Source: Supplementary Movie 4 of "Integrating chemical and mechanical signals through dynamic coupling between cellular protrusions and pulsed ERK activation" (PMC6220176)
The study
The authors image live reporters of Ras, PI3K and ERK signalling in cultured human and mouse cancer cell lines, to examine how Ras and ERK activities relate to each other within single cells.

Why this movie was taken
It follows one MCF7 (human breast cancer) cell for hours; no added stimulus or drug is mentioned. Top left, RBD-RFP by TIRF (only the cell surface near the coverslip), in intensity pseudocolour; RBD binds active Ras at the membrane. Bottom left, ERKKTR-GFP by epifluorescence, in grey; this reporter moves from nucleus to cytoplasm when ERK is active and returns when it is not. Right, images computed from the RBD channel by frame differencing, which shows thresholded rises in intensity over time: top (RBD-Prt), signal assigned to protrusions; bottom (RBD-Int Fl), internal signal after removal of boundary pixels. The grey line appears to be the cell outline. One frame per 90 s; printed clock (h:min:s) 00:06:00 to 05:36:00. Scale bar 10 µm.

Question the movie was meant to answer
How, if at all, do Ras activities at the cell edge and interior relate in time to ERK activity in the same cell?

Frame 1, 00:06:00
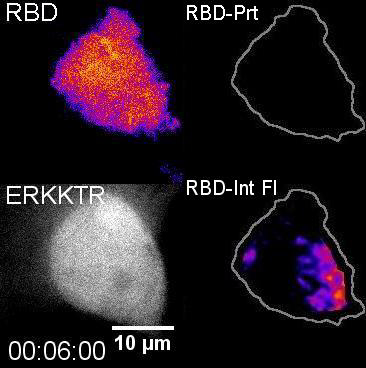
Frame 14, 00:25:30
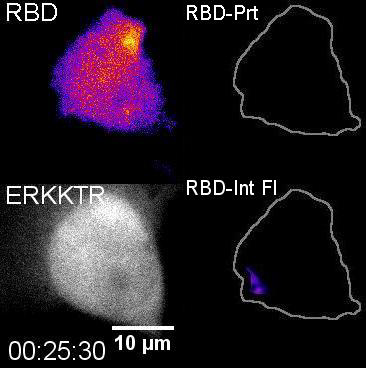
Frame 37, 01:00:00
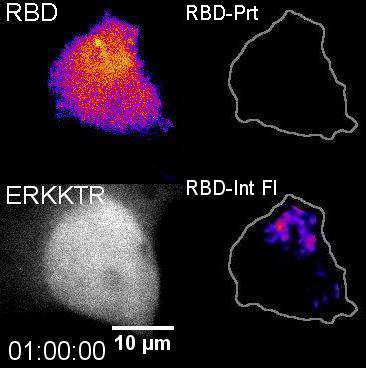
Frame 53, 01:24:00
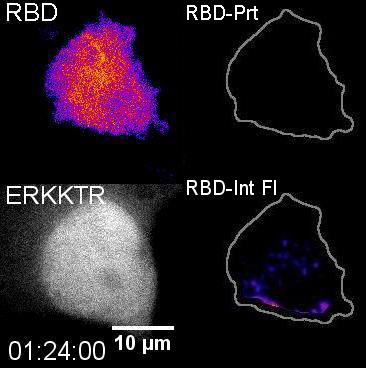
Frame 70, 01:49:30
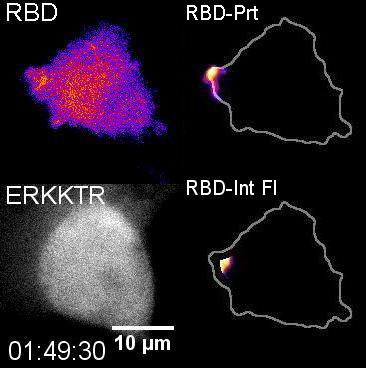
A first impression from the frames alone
Edge bursts often follow a broad basal RBD rise that then contracts, as if diffuse active Ras condenses into one patch. Seen: RBD is high over most of the basal membrane at 0:06, 1:24-1:30 and 3:04-3:06. Each time it then falls over much of the membrane while one edge site brightens: upper right by 0:15, left flank by 1:49, upper left by 3:13. The three ERK pulses follow these sequences. The 3:55 broad rise also leaves one surviving lobe at the lower left (though that lobe had begun by 3:51), and the long plateau to about 5:16 precedes the left knob. The notes treat interior and edge events as rivals for explaining ERK; they could be two stages of one process. Inference: competition for a limited Ras activator or for the reporter, or a global inhibitor left by the broad episode, would let only the site with strongest local feedback survive. Broad rises at 1:00, 2:24 and 4:18 were confined mostly to the upper half and left no RBD-rich lobe, so whole-membrane coverage may matter. Few events, so chance is possible.

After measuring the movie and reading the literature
Ras signal dims elsewhere as an edge brightens
In one breast cancer cell, far-side Ras-reporter signal on the underside dimmed during 4 of 5 measured edge brightenings, but dimming of that size is fairly common at other times and most broad rises were not followed by a strong edge burst, so the movie does not show a spread-out signal condensing into one patch.

The first reader proposed that active Ras first spreads over the whole underside of this MCF7 cell and then condenses into one edge patch. The tests this needs come out against it or cannot be run. Only 2 of 9 broad peaks led to a strong edge burst within 20 minutes, against 1.8 by chance. In 3 of 3 strong bursts the patch starts while the rest is within 1-5% of its recent high, so it is not a survivor of an earlier fall. Rises over about 90% of the cell at 3:57 and 4:19 do not obey the rule. Total signal falls and losses exceed gains. No membrane marker, second MCF7 RBD cell or whole-surface activation is available, so cause is untested.

What is seen is narrower. As an edge site brightens, the rest dims: 99 to 84, 112 to 88 and 89 to 69 decoded units in the three strong bursts, graded from patch to far side. With two weaker events, far membrane falls in 4 of 5, even within pixels that never leave the footprint; the lower-left lobe shows none. Pooled, the core fall at strong bursts exceeds that at shifted times (p about 0.005). But falls as large occur in 12-20% of all windows, the tests are several and uncorrected, and it is one cell. Some tests also find basal RBD high before events (p 0.01-0.05), others do not. ERK peaks follow the three strong events, as published.

Nothing repeats it: 0 of 4 movies. PH-AKT cells show neither a raised core beforehand nor a fall during protrusion, though that is a PI3K proxy with four MCF7 events. In Movie 1 Lyn rises along with RBD where a protrusion spreads, and rear RBD/Lyn does not drop. Changing contact is therefore a serious explanation; the footprint shrinks strongly in the upper-left event, but not in the left-flank or 5:33 events.

The paper plots these traces but correlates them only with ERK; its nearest statement is a global response followed by patches after EGF. Whole-cell inhibition by one protrusion is described in Dictyostelium (PMC7465517), and winner-take-all competition in yeast.

My judgement: largely independent basal fluctuations and excitable edge protrusions, with contact changes adding to the dimming (about 70%). True suppression of far Ras during a burst is possible (about 15%) and could be tested by RBD/Lyn ratio imaging. Condensation is unlikely (about 6%).

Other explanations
1. Real antagonism during a burst (global inhibitor or cortex tension), about 15%. For: 4 of 5 events with far dimming, graded tilt in 3 of 3, pooled p=0.005. Against: each fall is individually common, 1 of 5 shows none, the core falls after bursts and without bursts too, PH-AKT cells do not show it.
2. Condensation or winner-take-all for a limited Ras activator, about 6%. For: high level at onset in 3 of 3. Against: 2 of 9 prediction, wrong order, total not conserved.
3. Competition for limited reporter, about 5%. For: simultaneous loss and gain. Against: loss exceeds gain 1.7-2.9 fold (the nonlinear display weakens this).
4. Bleaching or focus drift alone, about 4%. For: step down in mean RBD from 82 to 42 around 1:45-2:03, overlapping the left-flank event. Against: opposite changes on the two sides, later recoveries.

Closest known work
PMC6220176 (opened, source): same cell and traces, EGF global-then-patches; no basal-to-edge test.
PMC7465517 (opened): nearest biology; in Dictyostelium an extending pseudopod strongly inhibits a second one throughout the cell, and Ras-GTP can be near-uniform or in patches. Differs: amoeba, seconds, inhibition measured on pseudopods, not on far Ras.
PMC6432713 (opened, passages): excitable Ras breaks symmetry; model starts uniform. Differs: amoeba, no recurring broad basal episodes found.
PMC6413885 (opened, passages): excitable-network waves organise protrusions; model has a global inhibitor. Differs: Dictyostelium giant cells.
PMC8116050 (opened, passages): GTPase competition leaving one winner, in yeast Cdc42.
Left as new: only the possible far-side RBD dimming during edge bursts in one unstimulated MCF7 cell (4 of 5 events), weakly supported.

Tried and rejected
Broad peaks as predictors of strong bursts (2 of 9). Coverage as the deciding factor (3:57 and 4:19.5). Reporter conservation (total falls). PH-AKT replication (none). Far dimming as exceptional for single events (mostly not). Footprint loss as the only cause (not in left-flank or 5:33 events). Absolute coverage threshold, because signal steps down mid-movie. Repeated or spliced frames (none). Core-minus-edge lag correlation weak (at most 0.2 with core leading; negative, down to -0.37, with edge leading), which fits dimming after the edge rise rather than a broad rise before it. Limits: one cell, few events, compressed display-scaled data, event times partly read by eye, several uncorrected tests.

